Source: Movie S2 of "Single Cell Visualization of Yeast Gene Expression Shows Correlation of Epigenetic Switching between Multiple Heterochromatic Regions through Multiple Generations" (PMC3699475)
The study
The authors follow single budding yeast (Saccharomyces cerevisiae) cells and their descendants by time-lapse microscopy, using fluorescent reporter genes placed at or near silenced chromosome regions (HMR, HML, telomere), to ask how reporter expression behaves from generation to generation.

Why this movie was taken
It shows the control strain, Euchromatin/Euchromatin (FUY257), in which both reporters sit in euchromatin, outside the silenced regions. HTB1-EGFP (histone H2B tag, green) is at TRP1 on chromosome IV; HTB1-2x mCherry (H2B tag, red) is at HIS3 on chromosome XV. Overlap of green and red appears yellow. One panel, labelled Merge: differential interference contrast (grey) with both fluorescence channels. Cells grow in a microfluidic plate, filmed with a 40x objective; a single starting cell is placed at the centre of the field. The printed clock runs from 0 to about 16 h 3 min over 25 frames, about 40 min apart. No scale bar is shown.

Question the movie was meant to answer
How do the green and red signals of the two euchromatic reporters behave, in each cell and relative to each other, as the cells divide?

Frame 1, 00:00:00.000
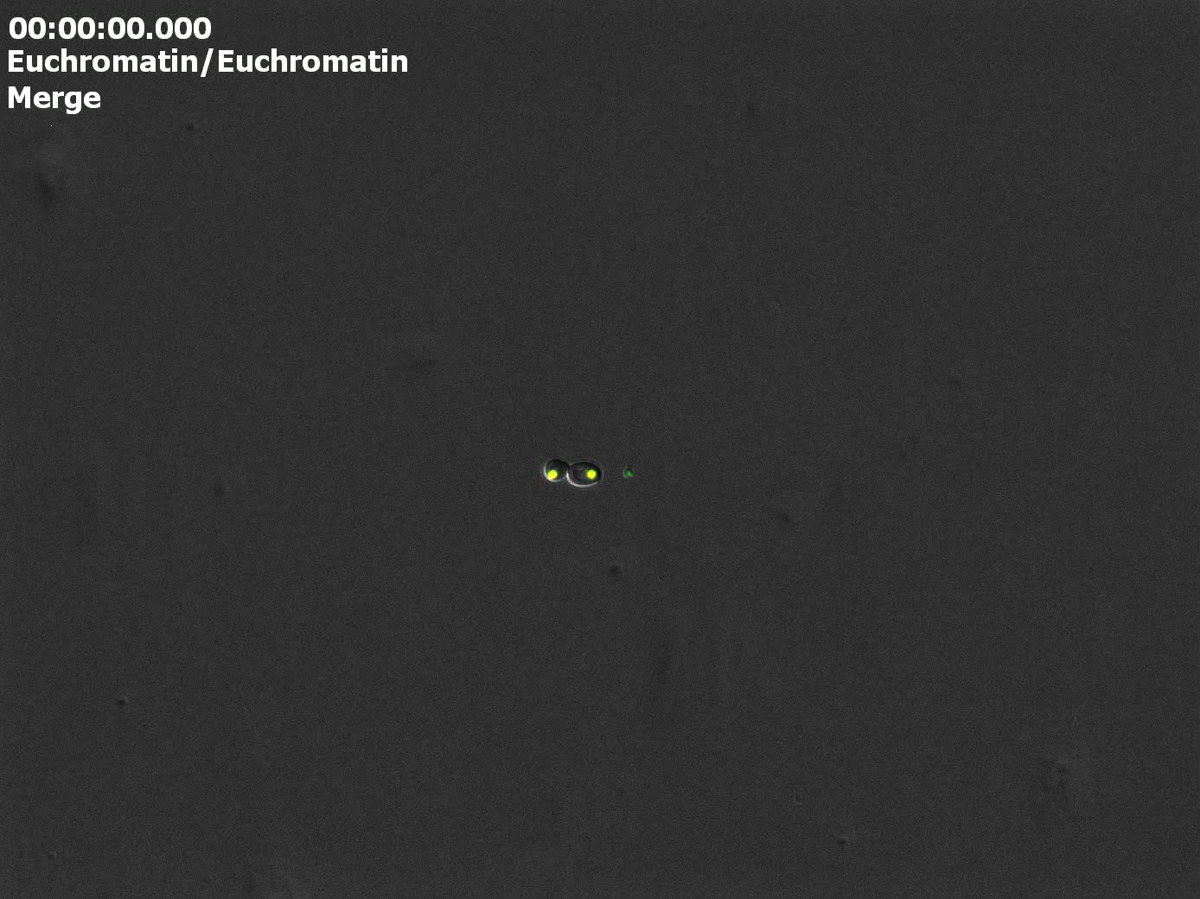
A budding yeast founder is starting a lineage with both histone reporters on. Two joined cell bodies, a mother and her large bud or newly separated daughter, each hold one compact nucleus in which H2B-EGFP and H2B-mCherry overlap, so both genes have been expressed and both products packed into chromatin. With a nucleus already in each body, nuclear division is over; whether cytokinesis is complete cannot be judged here.

Yeast divides by growing a bud, moving one set of chromosomes into it and separating. Tagged H2B is built into nucleosomes, so the signal marks the nucleus. Because histones are generally stable and shared out at mitosis, brightness reflects inherited protein as well as new synthesis: steady signal through many divisions requires continued transcription, whereas a gene shut off would fade by dilution over generations.

At HMR, HML and telomeres, Sir proteins are known to form heritable silent chromatin. Here EGFP sits at TRP1 and mCherry at HIS3, both outside such regions, so this control asks how uniformly two unsilenced genes on different chromosomes are expressed down a pedigree. The small EGFP-channel speck beside the pair lacks a recognisable cell body and is probably not part of the lineage.

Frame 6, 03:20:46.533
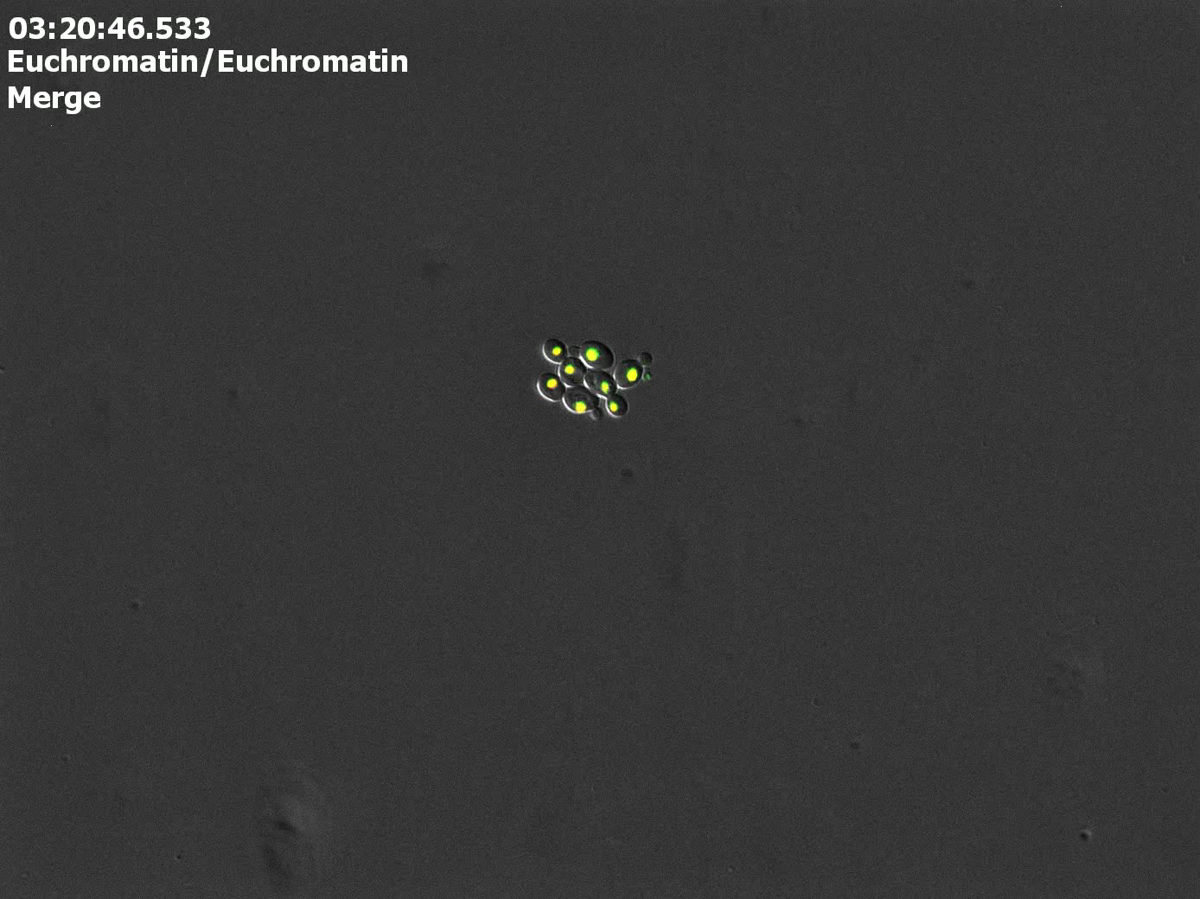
The lineage has completed two rounds of doubling, and every nucleus has kept both reporters on. Two nucleated bodies have become eight in about 200 minutes, so doubling averages roughly 100 minutes. The founders were not synchronous: the smaller, rounder body had budded by 40 minutes and then passed a nucleus into its bud, giving three nuclei, while its larger partner budded only after about 100 minutes. All three then carried buds and reached six nuclei within the next 40 minutes. In other work the smaller daughter is the one with the longer G1 (PMC2756959), so waiting to reach budding size does not readily explain a lag in the larger body; recovery after loading is possible, but nothing here reports the cause.

Several small buds without a nucleus now show that the next cycle has begun, since a bud forms well before chromosomes enter it.

H2B-EGFP and H2B-mCherry still overlap in all eight nuclei with no progressive dimming. Two doublings without synthesis would leave about a quarter of the protein per cell, so both genes are probably still being transcribed. The neighbouring EGFP-channel speck has neither grown nor divided, supporting its exclusion.

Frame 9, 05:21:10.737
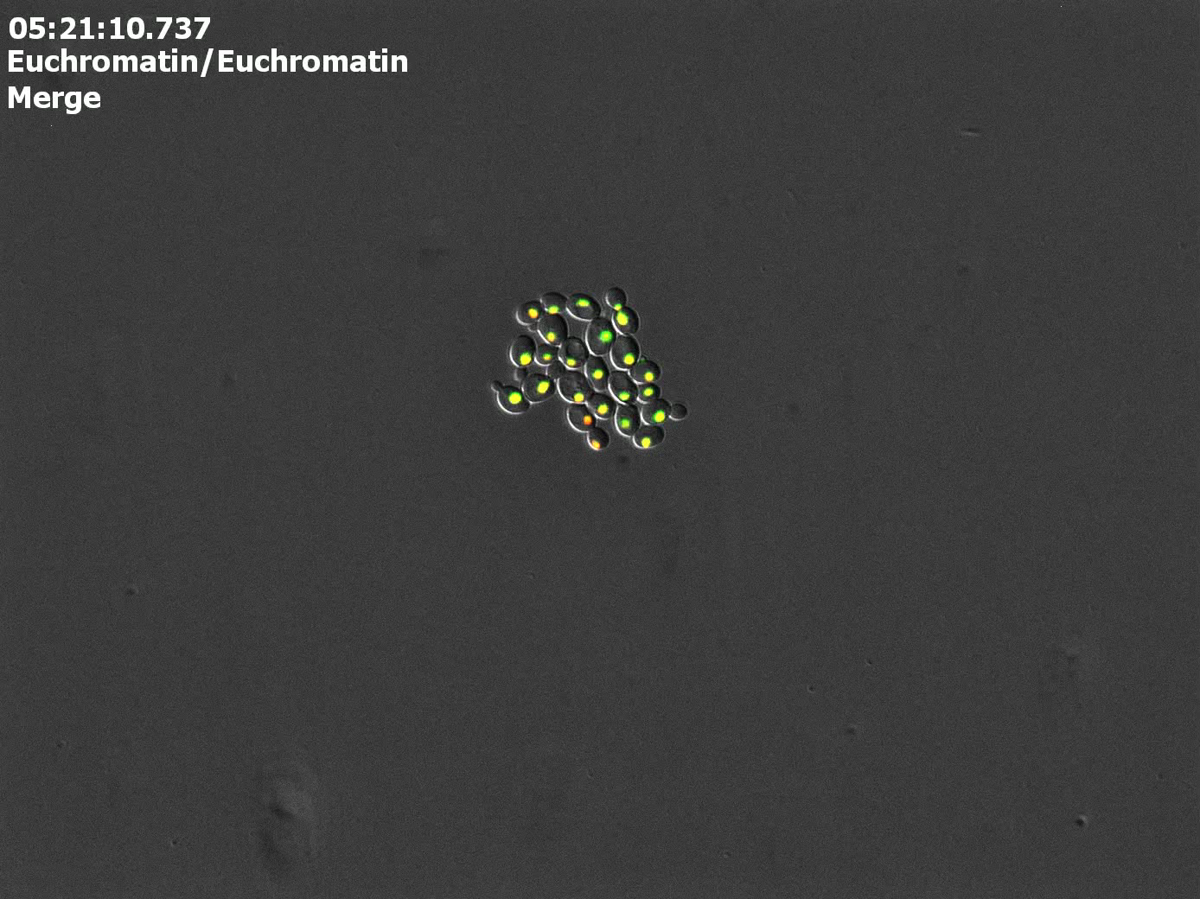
The lineage has gone through about one and a half more doublings, and both reporters remain on in every nucleus I can resolve. Nuclei rise from 8 to 11, then 16, then about 23 in two hours, a doubling time near 80 minutes, shorter than the earlier average. Divisions are now staggered: some cells carry small buds without a nucleus, while one at the colony edge is threading its nucleus through the bud neck.

The H2B-EGFP to H2B-mCherry ratio now varies modestly between cells. A cell that began as a nucleus-free bud became relatively mCherry-rich, and the daughter it has now produced shares that bias; a few other nuclei lean toward EGFP. Each gene's output probably fluctuates, and stable tagged histones pass to both cells at mitosis, so relatives can resemble each other without inherited silencing. Slower mCherry maturation or focus differences between channels could add to this spread. Neither signal is lost, so nothing here suggests a gene has shut off.

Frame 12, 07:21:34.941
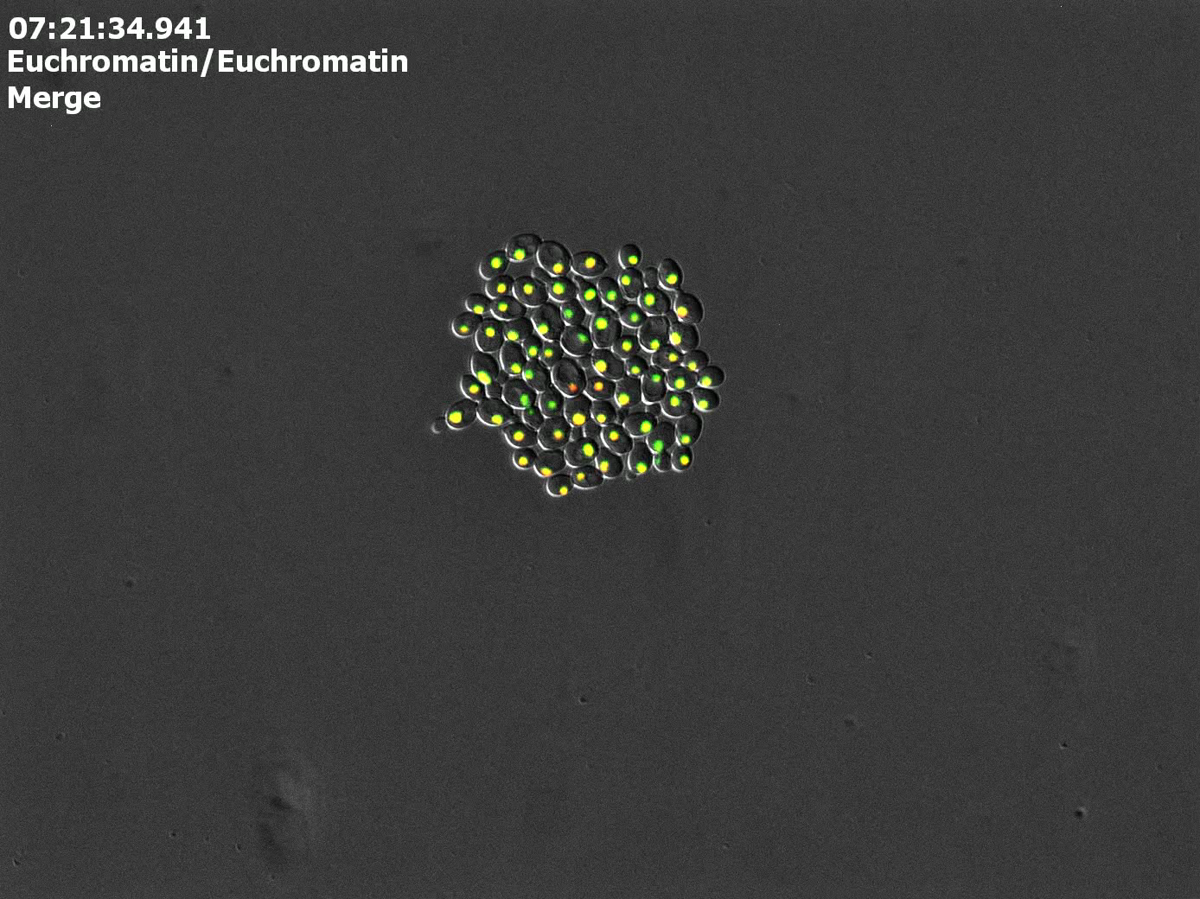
The lineage keeps dividing at an unslowed rate, and the two reporters drift in relative strength without either showing sustained loss. Resolvable nuclei rise from about 23 to 34, roughly 45-50 and then nearly 70 in two hours, a doubling time close to 75-80 minutes, so crowding in this single layer is not yet limiting growth. Small buds without nuclei sit among divided cells, so cycles remain staggered.

The mCherry-rich mother and daughter noted earlier return toward a balanced ratio by 6:41. The lean now shows in a large, vacuolated central cell, the very cell that budded off that mCherry-rich mother, and in a small neighbour that is probably its newest bud. This vacuolated cell looked balanced two hours ago, and the daughter it made in between leaned toward mCherry at 6:41 but is balanced now. A lean that comes and goes within one family suits fluctuating expression, partly shared at division, better than a stable heritable state, although the vacuolated cell's nucleus is dim and may be out of focus.

A few dim nuclei lean toward EGFP; the merge cannot show how much mCherry they retain. A colony-wide lean toward EGFP midway reversed in these unsynchronised cells, so it probably reflects focus or exposure.

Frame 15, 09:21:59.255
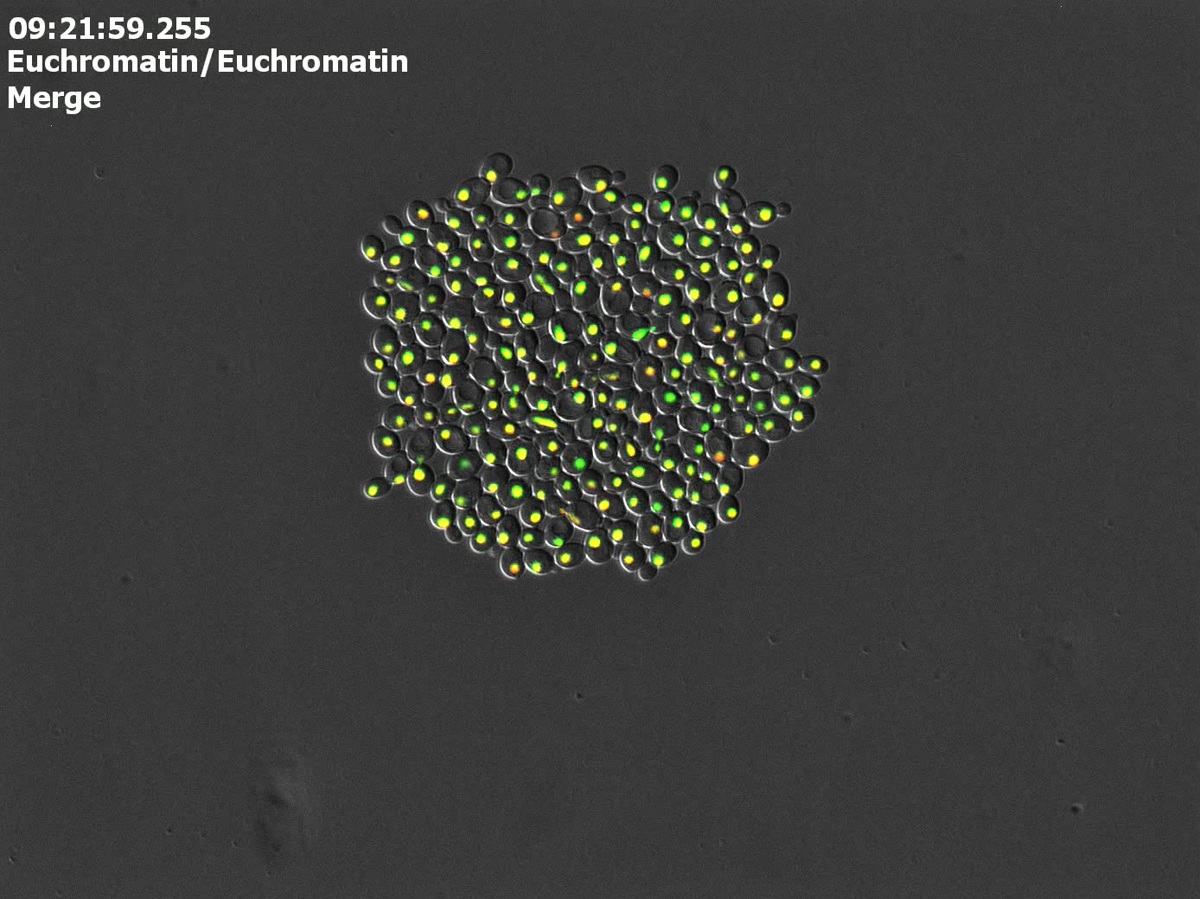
The lineage is still growing exponentially, and nearly every resolvable nucleus keeps both reporters. Nuclei rise from about 70 to roughly 200 in two hours, close to 80 minutes per doubling, so neither nutrients nor crowding is clearly limiting yet. Cycles remain staggered: small buds without nuclei sit beside cells whose chromatin is stretched into a bar, as in anaphase, when the spindle pulls chromosomes through the bud neck. Most bars carry H2B-EGFP and H2B-mCherry together, as expected if both cells inherit both proteins. Ratios in these bars are less reliable, because a nucleus can move between channel exposures.

A few nuclei lean toward mCherry, including two neighbours near the colony edge, while others lean toward EGFP. The neighbours may be relatives sharing inherited histone, but I cannot trace their parentage. No mCherry-rich or EGFP-rich sector is spreading, which favours modest expression noise over a heritable switch. Some large cells show neither signal, probably because their nuclei lie out of focus.

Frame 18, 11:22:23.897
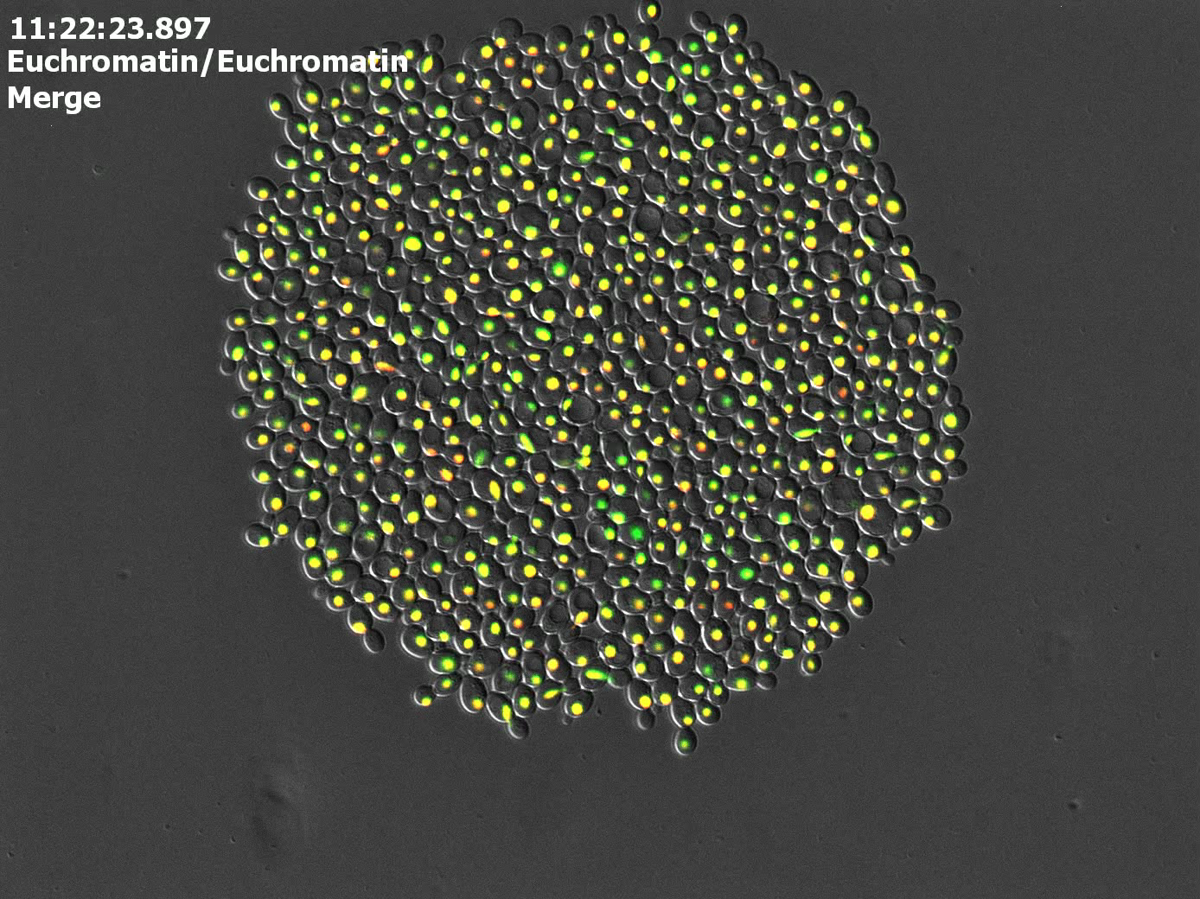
The colony is still growing exponentially and both euchromatic reporters remain on in nearly every resolvable nucleus, but one cell has failed to share out its chromosomes. A large cell near the edge budded soon after 9:22. By 10:02 most of its chromatin lay in the bud, with a small remnant still in the mother at the neck. It never drew back: at 11:22 one bright nucleus carrying both histones sits inside the former bud beside the neck, while the mother holds only a faint EGFP wisp and no nucleus of its own. A misplaced or defective spindle is a likely cause, since chromosomes then end up on one side of the neck (PMC3004881), but no spindle is labelled.

Elsewhere division is normal. About 530 nuclei are resolved, nearly threefold more than two hours ago, a doubling time near 80 minutes. Stretched anaphase nuclei and small buds occur deep inside as well as at the rim, so interior cells keep dividing and probably push their neighbours outward.

Cells leaning toward H2B-mCherry or H2B-EGFP remain scattered. A few EGFP-rich nuclei lie close together below the centre, perhaps as relatives, but no uniform sector has formed. A heritable shutoff begun several generations ago should by now have left a patch of single-reporter descendants, although dim nuclei cannot be scored reliably.

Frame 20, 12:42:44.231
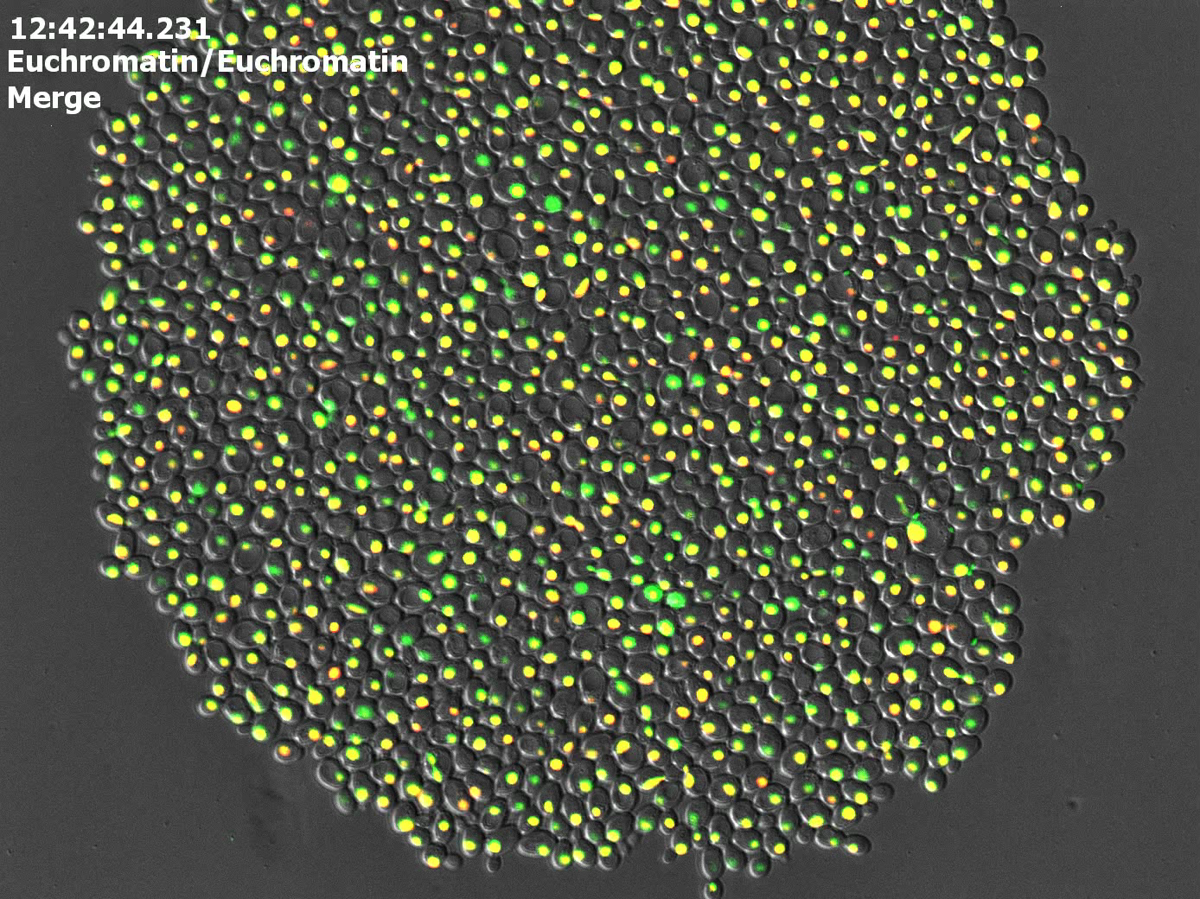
The colony doubles once more in about 80 minutes, so exponential growth has not slowed, and both euchromatic reporters stay on in nearly all clearly focused nuclei. Its area roughly doubles, implying about a thousand cells, although the upper edge has now left the field and full counts are no longer possible. The free margin advances about six cell diameters, too far for rim cells to achieve by budding alone; division throughout the interior must be pushing the outer cells outward.

The EGFP-rich nuclei below the centre appear to persist as a small cluster, moving outward with their neighbours. They may be relatives sharing inherited histone or a slowly fluctuating expression level, but balanced cells surround them, and single-cycle persistence does not show heritable silencing. Many faint EGFP-only patches are blurred, so they probably reflect focus rather than loss of mCherry.

The cell whose nucleus moved into the bud has now been stuck for about 2 h 40 min, two cycles for its neighbours. Its nucleus has enlarged well beyond any other, with both histones, so H2B synthesis has probably continued without division. A thin chromatin strand, mainly visible through H2B-EGFP, runs through the neck into the otherwise nucleus-free mother, and both bodies are swelling without new buds.

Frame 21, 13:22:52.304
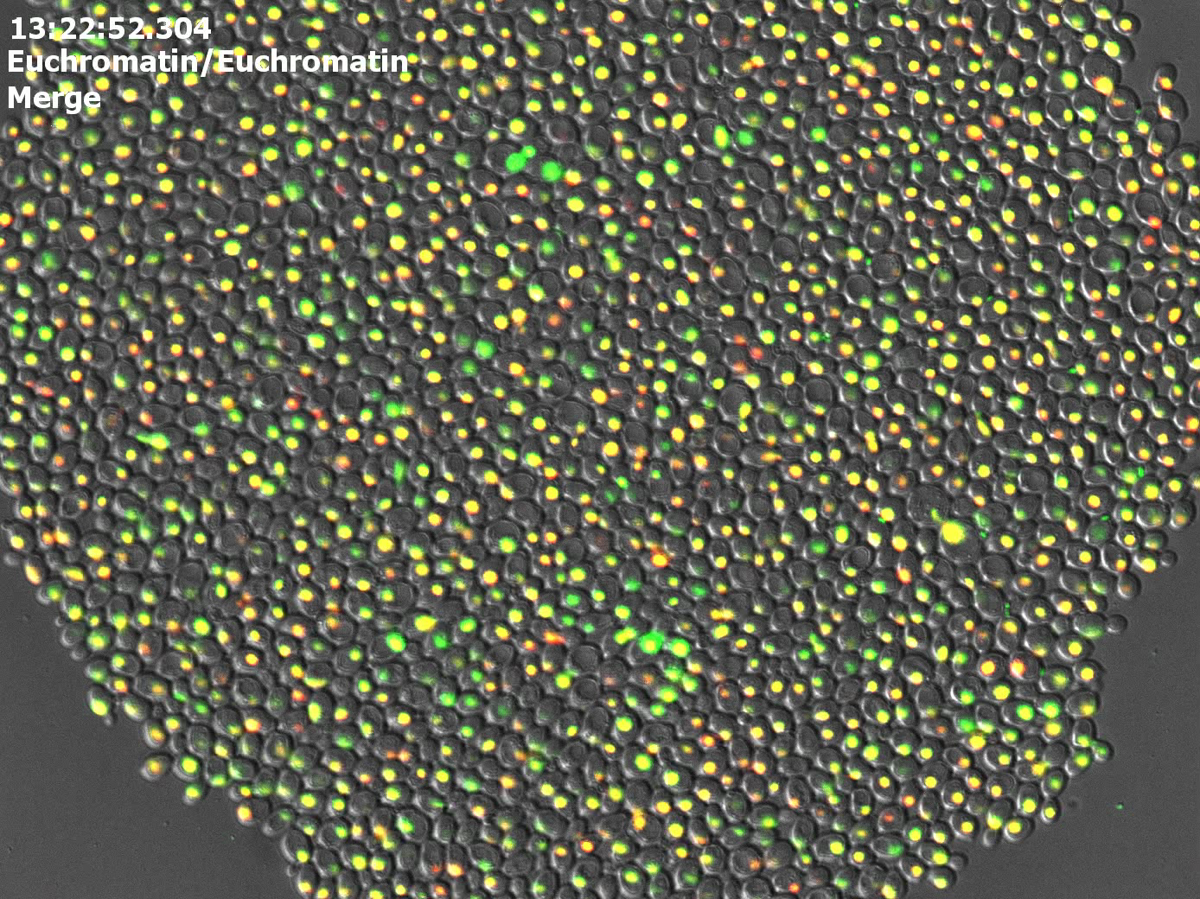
The colony keeps growing at close to its earlier rate, and nearly every clearly focused nucleus still carries both histones. The visible margins advance about three cell diameters in 40 minutes, roughly as an 80-minute doubling predicts, while stretched nuclei and small buds deep inside show that interior cells still divide and push outward.

The EGFP-rich cluster below the centre persists and has apparently enlarged to six or seven nuclei, strengthening the case for kinship. Several retain overlapping mCherry, so they probably inherited high EGFP output rather than silenced mCherry. A second EGFP-rich group, above the centre, also persists, though its mCherry is harder to judge. More nuclei now lean toward mCherry colony-wide; a simultaneous shift in unsynchronised cells suggests focus or exposure.

The very bright nucleus still sits at the neck of the swollen former bud, with a chromatin strand carrying both histones reaching into the mother, which has no nucleus of its own. This arrangement is now about 3 h 20 min old, far too long for anaphase. Known checkpoints delay mitotic exit when the spindle is misplaced (PMC3004881), which would fit, but a trapped chromosome bridge could look the same.

